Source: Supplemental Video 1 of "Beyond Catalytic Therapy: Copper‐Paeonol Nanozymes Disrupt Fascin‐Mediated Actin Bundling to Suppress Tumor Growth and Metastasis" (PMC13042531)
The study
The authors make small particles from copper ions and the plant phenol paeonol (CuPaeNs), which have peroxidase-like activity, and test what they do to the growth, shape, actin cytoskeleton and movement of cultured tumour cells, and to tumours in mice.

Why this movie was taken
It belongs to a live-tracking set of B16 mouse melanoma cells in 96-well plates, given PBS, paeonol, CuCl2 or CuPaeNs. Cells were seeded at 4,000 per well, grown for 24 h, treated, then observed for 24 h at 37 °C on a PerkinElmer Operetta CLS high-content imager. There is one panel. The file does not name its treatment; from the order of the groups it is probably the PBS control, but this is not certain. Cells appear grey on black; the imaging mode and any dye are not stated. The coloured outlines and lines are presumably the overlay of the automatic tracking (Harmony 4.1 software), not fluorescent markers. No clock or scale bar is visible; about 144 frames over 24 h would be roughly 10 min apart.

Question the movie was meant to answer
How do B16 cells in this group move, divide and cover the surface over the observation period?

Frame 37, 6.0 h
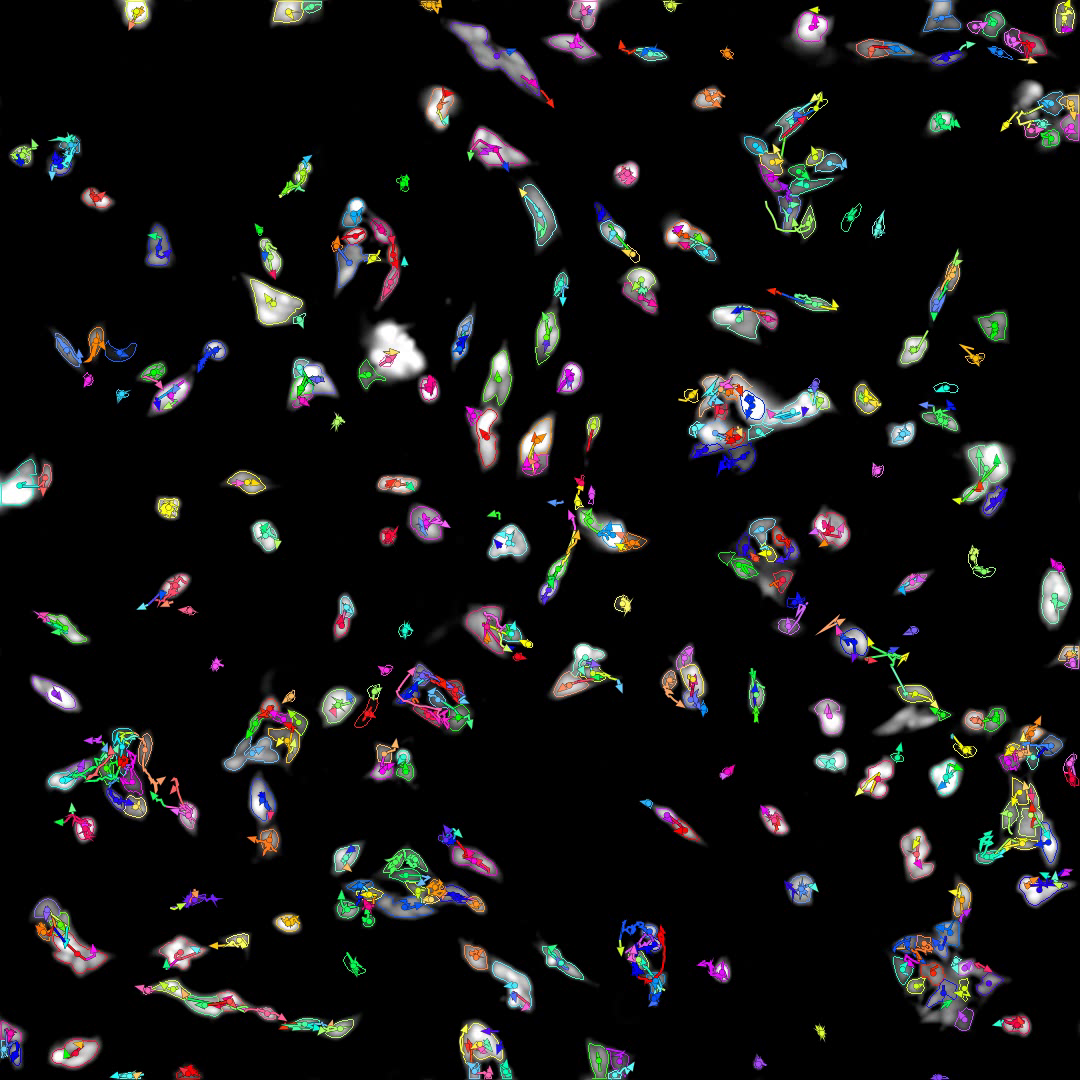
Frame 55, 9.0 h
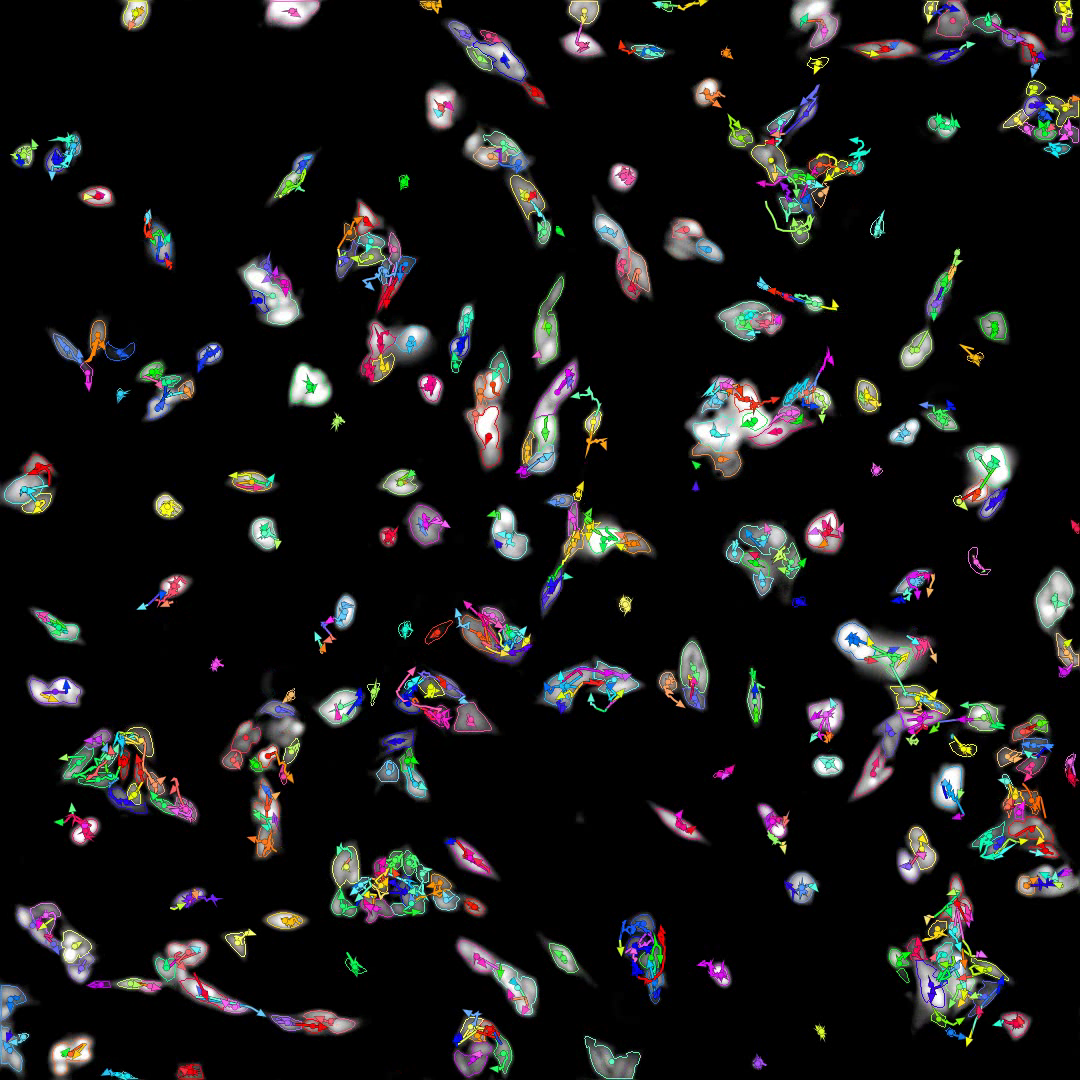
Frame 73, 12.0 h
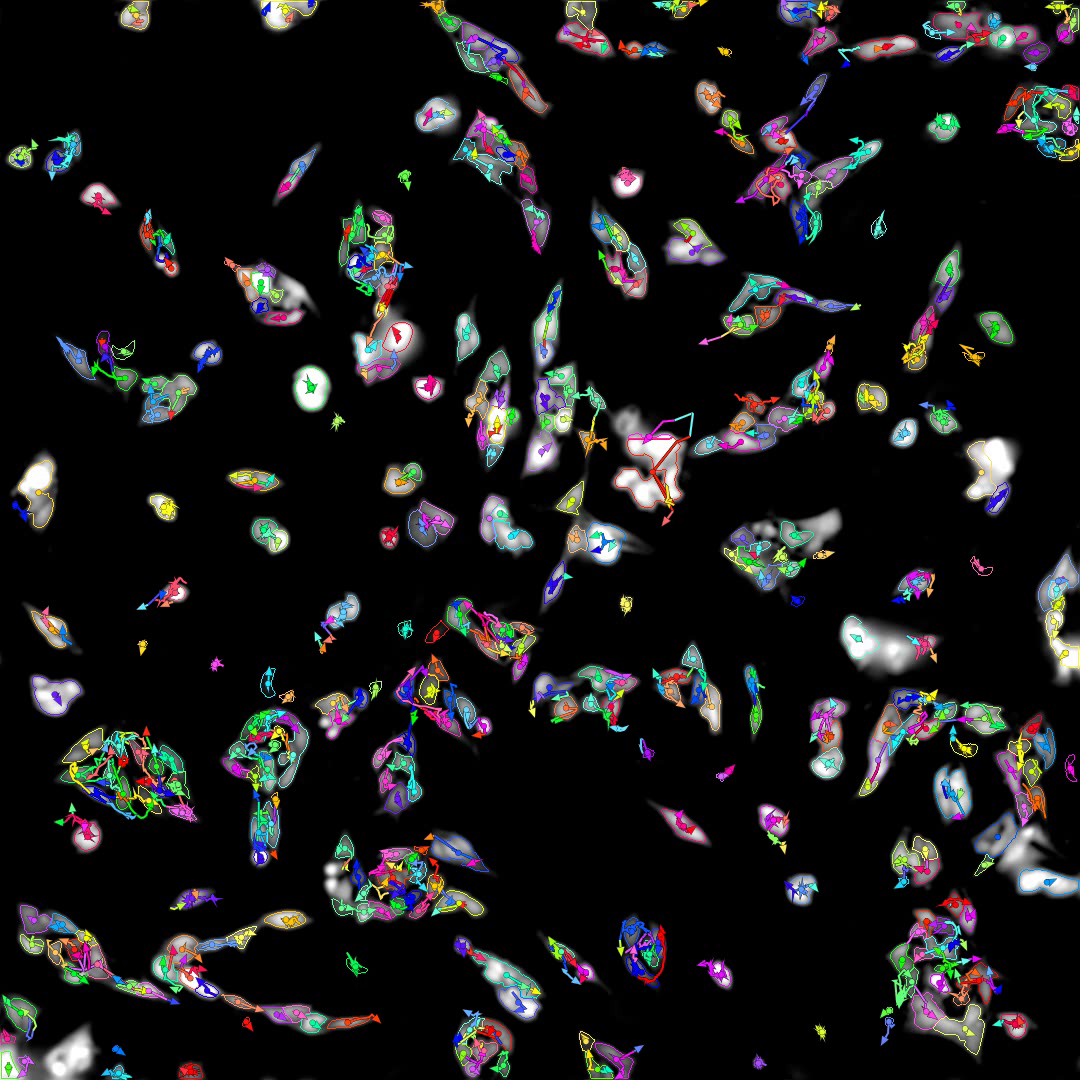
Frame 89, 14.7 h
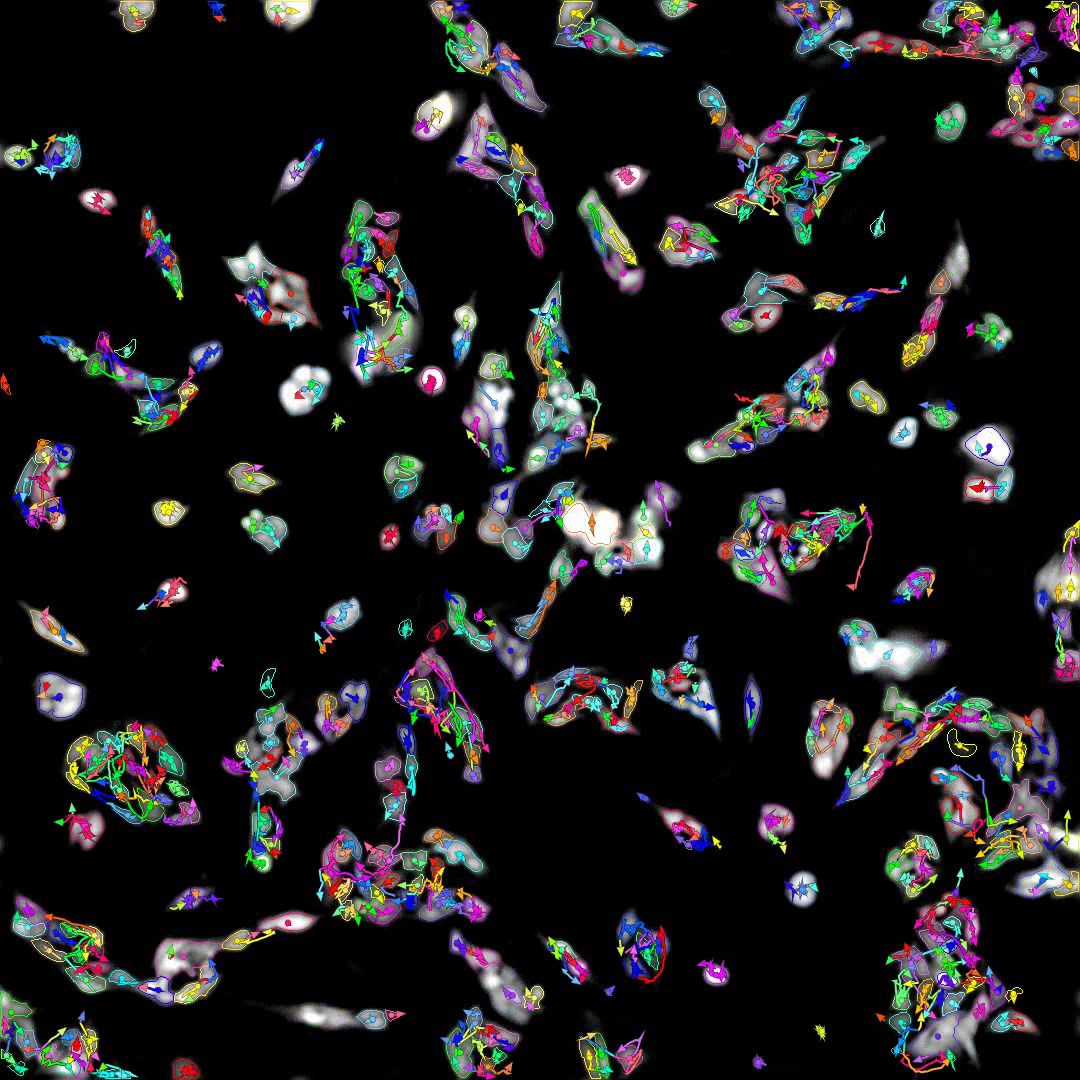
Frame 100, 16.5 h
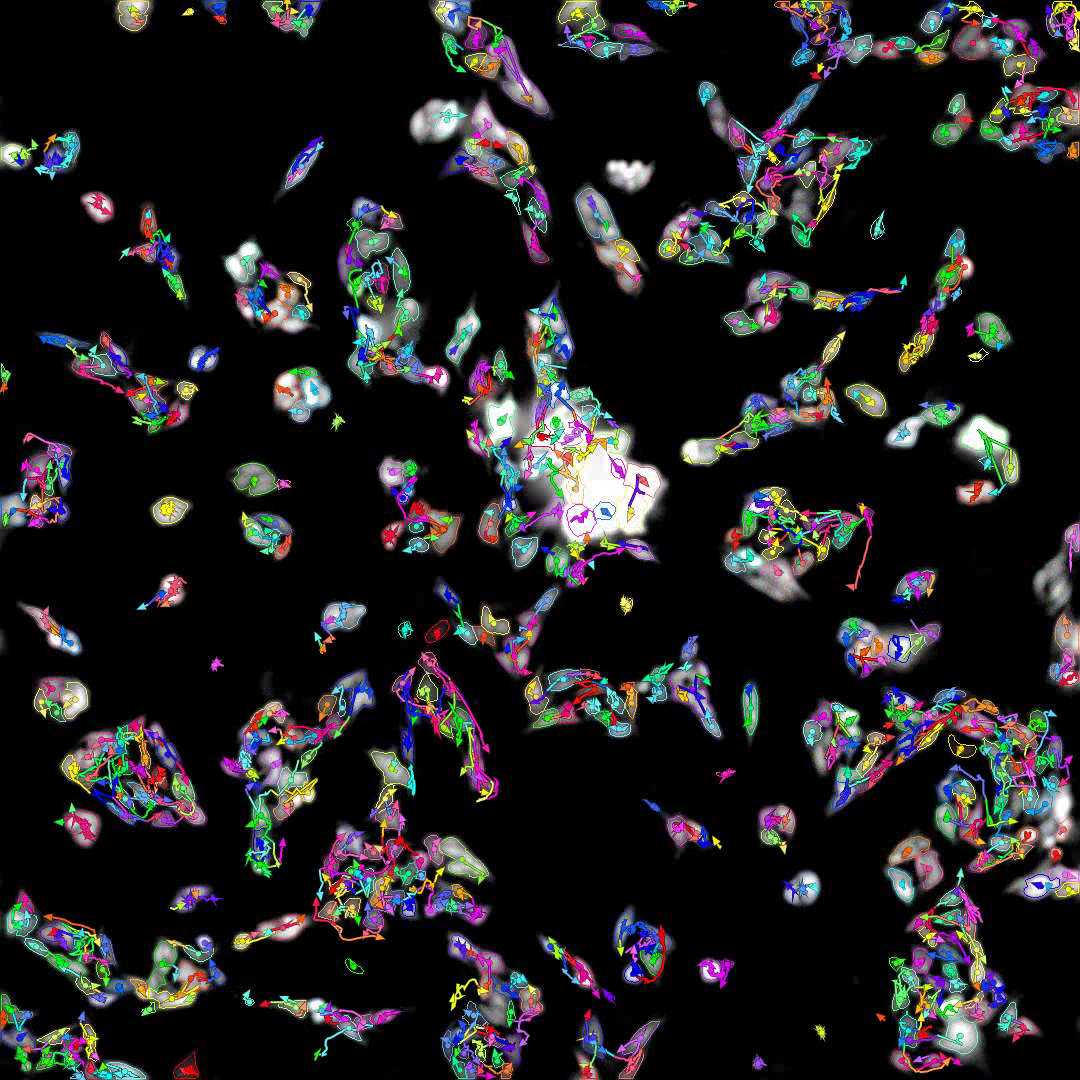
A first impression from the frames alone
The raised, ring-like part of one colony peels off as a unit, crosses bare surface and re-lodges on a neighbouring colony. Seen: from about 2 to 9.5 h this cluster has a bright, compact part, at times ring-like around a dim hole, next to a spread arm. Between 10.2 and 12.0 h the bright part comes away whole. By 12.3-13 h it touches the star-shaped group and stays there, while the spread arm remains and keeps growing. Donor, transit and recipient can therefore all be followed in one field, which is stronger than generic drifting debris. Inference: cells that hold each other more strongly than the plate can be shed as a multicellular packet and seed another colony, so local cover is not only local division. It is not known whether the packet is alive or whether its cells spread after landing.

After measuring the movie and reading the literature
Loose cell clump flips onto a neighbouring colony
In one event in one movie, a raised clump of melanoma cells pivoted on the edge of its colony, let go, and within about 20 minutes was stuck to the neighbouring colony; what drove it, and whether its cells live and grow there, is untested.

Two things the larger claim needs are missing. Whether the transferred cells survive and grow could not be tested, and while the packet was readable, frames 76-93, it did not spread. What moves it is also unsettled: a common plate jolt, tested against another loose clump in the field, was not supported (r = 0.26).

The event itself is real, once, in one of four movies. A bright, piled-up mass, at times ring-like, grows on the left end of a spread B16 colony during the first nine hours. With the coloured overlay removed, it loosens at about 9.2 h (frame 56) and for more than two hours pivots on the colony end, a dim tail lobe sweeping from down through left to up. A blurred halo at frame 65 suggests that it lifts out of focus. It then tips down-left, still faintly joined to its donor at frame 73, and at the next real frame is joined to the star-shaped colony; frame 74 is a copy. The donor box loses about half its signal, the recipient gains somewhat more than that, and the corridor changes by 5%. The remaining arm persists and enlarges.

"Crosses bare surface" overstates it. The gap is smaller than the packet, which is free of both colonies in at most one frame and only at stricter thresholds. It is a tethered flip and hand-over.

In frames 92-96 a large blurred object arrives on the same spot, the biggest local gain in the movie with no donor in the field. The huge bright mass of later hours is thus largely something else.

Passive motion remains the likelier explanation, about 70%: the last steps were 54-59 px, where other objects' 99th percentile is 12.6 px, and the direction reversed. Anchored clumps swing in two of three other movies; in the third, matching the Control panel, a raised clump stayed put. Recoil of a strained tether or a short pulling protrusion is not excluded. No complete transfer was seen in the other three, and one field per treatment permits no comparison.

The paper's text passages and Figure 3 do not mention the event; supplementary images could not be opened. Figure 3M suggests that this movie is the paeonol group, not control. The nearest known result is stalk-tethered collective detachment of ovarian cancer cells. What is left is one well-resolved example in plated melanoma cells, whose cause and consequence are untested.

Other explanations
(a) A different floating object replaces the clump at 12 h: against it are the tail lobe followed through the sampled frames and the near-conserved corridor signal; under 5%.
(b) Active pulling or crawling (retraction of a strained tether, or protrusions of packet or recipient): against it are the step size and reversal of direction; for it, the failure of the common-jolt test and continued tether contact to frame 73; about 25%.
(c) Splice, drift or tracking artefact: neighbours stay put and frame 74 only duplicates 73; under 2%.
(d) The clump is dead or dying (compatible with either drive): neither shown nor excluded. No spreading for about 2.8 h is mildly for it; growth of the mass before release is mildly against it.
(e) Living packet that seeds the recipient: 0 of 1 packets showed spreading while readable; not excluded; about 10%.

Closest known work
Nearest: PMC6137025 (opened): ovarian cancer cells leave free-floating organoids singly or as groups (49% of 85 OV90 events were groups) on cellular stalks, imaged every 10 min; clusters seed metastases in mice. Same: tethered collective detachment. Differs: ovarian, organoid rather than plate, no live capture by a neighbour in the parts read.
PMC8124513 (opened in passages): adherent cervical and colon lines release viable cells that reattach, mostly around division. Same: spontaneous release and resettling. Differs: mainly single cells, not melanoma.
PMC5338862 (opened in passages): melanoma cells and aggregates coalesce in 3D Matrigel. Differs: active, in gel.
PMC10670461 (opened in passages): imposed fluid and bubble flow detaches thyroid cancer cells.
PMC9184589, PMC10483614: openings only.
Left as new: one live example, in plated B16 cells, of a clump going from one colony to the next with almost no free phase. No growth consequence is shown.

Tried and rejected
Common plate jolt as driver: tested by comparing jumps of the packet with the right-edge clump (r = 0.26, n = 20 intervals), the arm (0.30) and a flat colony (0.44); not supported (boxes include growth and overlay residue, and the duplicate pair 73/74 adds a shared zero).
Frame with the packet free of both colonies: none at threshold 40; frame 73 only at 80 or above.
Splice: only 73/74 and 145/146 are duplicates.
Packet fate after frame 93: defeated by the second object and saturation.
Automatic event counts: the detector finds the known event (frames 66-76) but also edge objects and ordinary movement, so its counts are not used as rates.
Donor arm after frame 96: fixed seed point fell outside the segment.
Supplement images: not viewable.

